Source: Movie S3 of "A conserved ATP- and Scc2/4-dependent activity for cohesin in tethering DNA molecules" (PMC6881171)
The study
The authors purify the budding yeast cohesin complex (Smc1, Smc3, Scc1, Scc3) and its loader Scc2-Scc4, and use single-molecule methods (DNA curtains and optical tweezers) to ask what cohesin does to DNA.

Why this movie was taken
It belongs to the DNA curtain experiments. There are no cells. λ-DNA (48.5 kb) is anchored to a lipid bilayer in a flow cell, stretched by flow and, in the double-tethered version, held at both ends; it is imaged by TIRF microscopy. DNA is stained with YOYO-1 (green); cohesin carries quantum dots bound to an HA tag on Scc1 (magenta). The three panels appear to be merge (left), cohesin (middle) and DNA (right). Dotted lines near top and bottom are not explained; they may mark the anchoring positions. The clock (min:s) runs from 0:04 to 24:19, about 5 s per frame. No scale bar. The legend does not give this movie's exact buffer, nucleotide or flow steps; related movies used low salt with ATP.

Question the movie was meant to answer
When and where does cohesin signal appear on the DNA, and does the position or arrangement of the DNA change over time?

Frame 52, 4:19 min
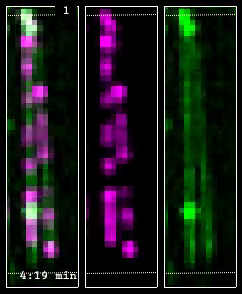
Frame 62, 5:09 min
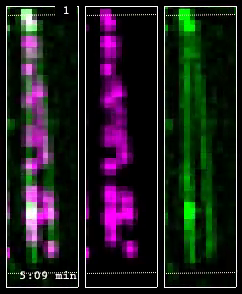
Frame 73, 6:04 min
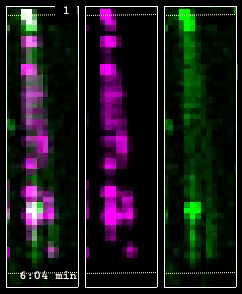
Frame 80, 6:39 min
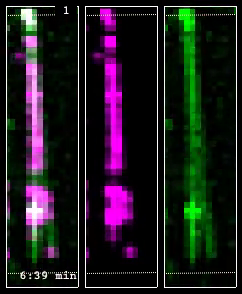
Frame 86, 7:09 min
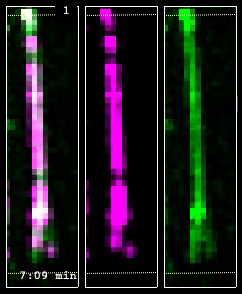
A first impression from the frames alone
Two DNAs pair in an abrupt zip after a failed approach, and the zip runs from the upper half toward the spot. Seen: the strands lie side by side for minutes while cohesin accumulates. They approach and part around 5:39-5:54. They then merge into one narrow line between 6:29 and 6:39, and closure reaches the stretch above the spot by about 6:49. Left-hand foci move right and right-hand foci move left, so this is mutual attraction rather than common sway. Inference: a threshold number of bridges is needed, after which each closed stretch brings neighbouring cohesin within reach of the second strand. Alternatives are a change in flow or tension that lets the strands touch, or multivalent quantum dots linking them.

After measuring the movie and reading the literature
Cohesin-coated DNA pair closes abruptly, top first
In one of three filmed pairs, two side-by-side DNA strands coated with cohesin stay apart for minutes and then close abruptly, the upper half within about 5-15 seconds and the lower part over roughly the next half minute, like a zip.

Do two neighbouring λ-DNAs coated with cohesin pair in one abrupt, travelling event? In this pair, mostly yes; in 1 of the 3 pairs filmed. What causes it cannot be tested here: no curtain pair without cohesin, ATP, loader or quantum dots is available.

The strands form a narrow wedge, converging at the top and about half a micron apart lower down. They stay separate for minutes while cohesin builds up. At frames 78-80 both DNA and cohesin profiles narrow sharply and the DNA line then sharpens. The upper half is about three-quarters closed by frame 79; the lower part reaches half closure 10-15 s later and finishes near frame 87. Cohesin bands reach half closure from frame 78 at the top to 86 near the bottom. A simulated wedge closing everywhere at once does not give this order. Within the upper half the order is barely resolved, and several cohesin rows could not be timed. A small fork remains at the bottom.

In the lower half both edges move inward; in the upper half mostly the left one does. Stuck spots hold still, so this is neither drift nor common sway.

Two parts of the reading fail or stay open. The 'failed approach' at 5:39-5:54 has no counterpart in the cohesin channel. The 'threshold number of bridges' is neither shown nor excluded: total cohesin is flat for the last 90 s before closure, but one band within the first-closing region rises by 11%, not significantly, and saturated pixels double.

S1 and S2 also pair, but not in this manner. S1 starts mid-strand and spreads over minutes; S2 closes piecemeal, steps again near frame 160, and stays open at the bottom. S1's timing is clearly different. S2 begins closing near the same clock time as S3, so a shared disturbance is unlikely but not ruled out.

The best explanation is cohesin bridging that spreads because each joined stretch brings the next within reach. Tweezer images show that cohesin with loader and ATP can hold two DNAs. Cross-linking by quantum dots, used in threefold excess, remains open.

The source paper reports pairing on curtains and draws it in Fig. 2E-F; I found no closure speed, direction or delay. PMC13539107 already reports cohesin zippering of two DNAs spreading from a first contact. This is a well-resolved case of a known behaviour; only the timing of a single closure is left as new.

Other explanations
1) Change in flow or tension lets strands touch (~12%). Against: anchor and stuck spots steady; closure is ordered; S1 shows no step at frame 79 and frame-to-frame changes are uncorrelated across movies (|r|<=0.12 at lag 0). For: S2 starts partial closure around frames 76-92 and its cohesin panel has change peaks at 76 and 79 (z 3.2, 3.1), so timing independence is clear for S1 only. Whether the pairs share a field is not stated. 2) Multivalent dots or antibodies link the DNAs (~15%). Dots were in 3x molar excess with coupled antibodies; a dot-free curtain would decide; not available. 3) Reduced thermal wobble makes two strands look like one (~3%). Against: both edges move inward below and the fork stays resolved; not independently tested. 4) Splice or display artefact (<3%): clock continuous, references unchanged.

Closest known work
Nearest: PMC13539107 (passages opened; NAR 2026): two separate DNAs undergo cohesin-mediated zippering from an initial contact point toward the ends (their Fig. S8E,F, not seen), explained by bridging with positive feedback. Same: pairing of two DNAs that starts at a contact and spreads. Differs: their general mechanism is ATP-independent; species and layout of S8E not established by me; here budding yeast cohesin on double-tethered curtains with quantum dots. Left as new: the timing of one closure (wait, then ~10-15 s lag from upper to lower half). PMC6881171 (source, opened): same pairing, no kinetics found. PMC7875533 (passages opened): yeast cohesin clusters by bridging; no two-DNA zippering in passages read. PMC13168374 (passages opened): ComEA bridging condensation; no two-strand zip in passages read. H-NS bridging (PMC5647153, PMC5681504): search listings only.

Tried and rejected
Failed first approach: a low DNA-width window with no match in cohesin. Bridge-number threshold: not supported by total signal, not excluded because of an 11% local rise and growing saturation. Generality of the abrupt zip: rejected, 0 of 2 other pairs. Common flow step: no correlated changes, but my earlier wording that no other pair changes at the same time was too strong, because S2 starts closing near frames 76-92. Wedge geometry faking direction: simulated simultaneous closure gives rho ~0. Drift: references steady. All-row cohesin order was weak (0.23) as several rows lack a clear step. First script failed on a missing library.

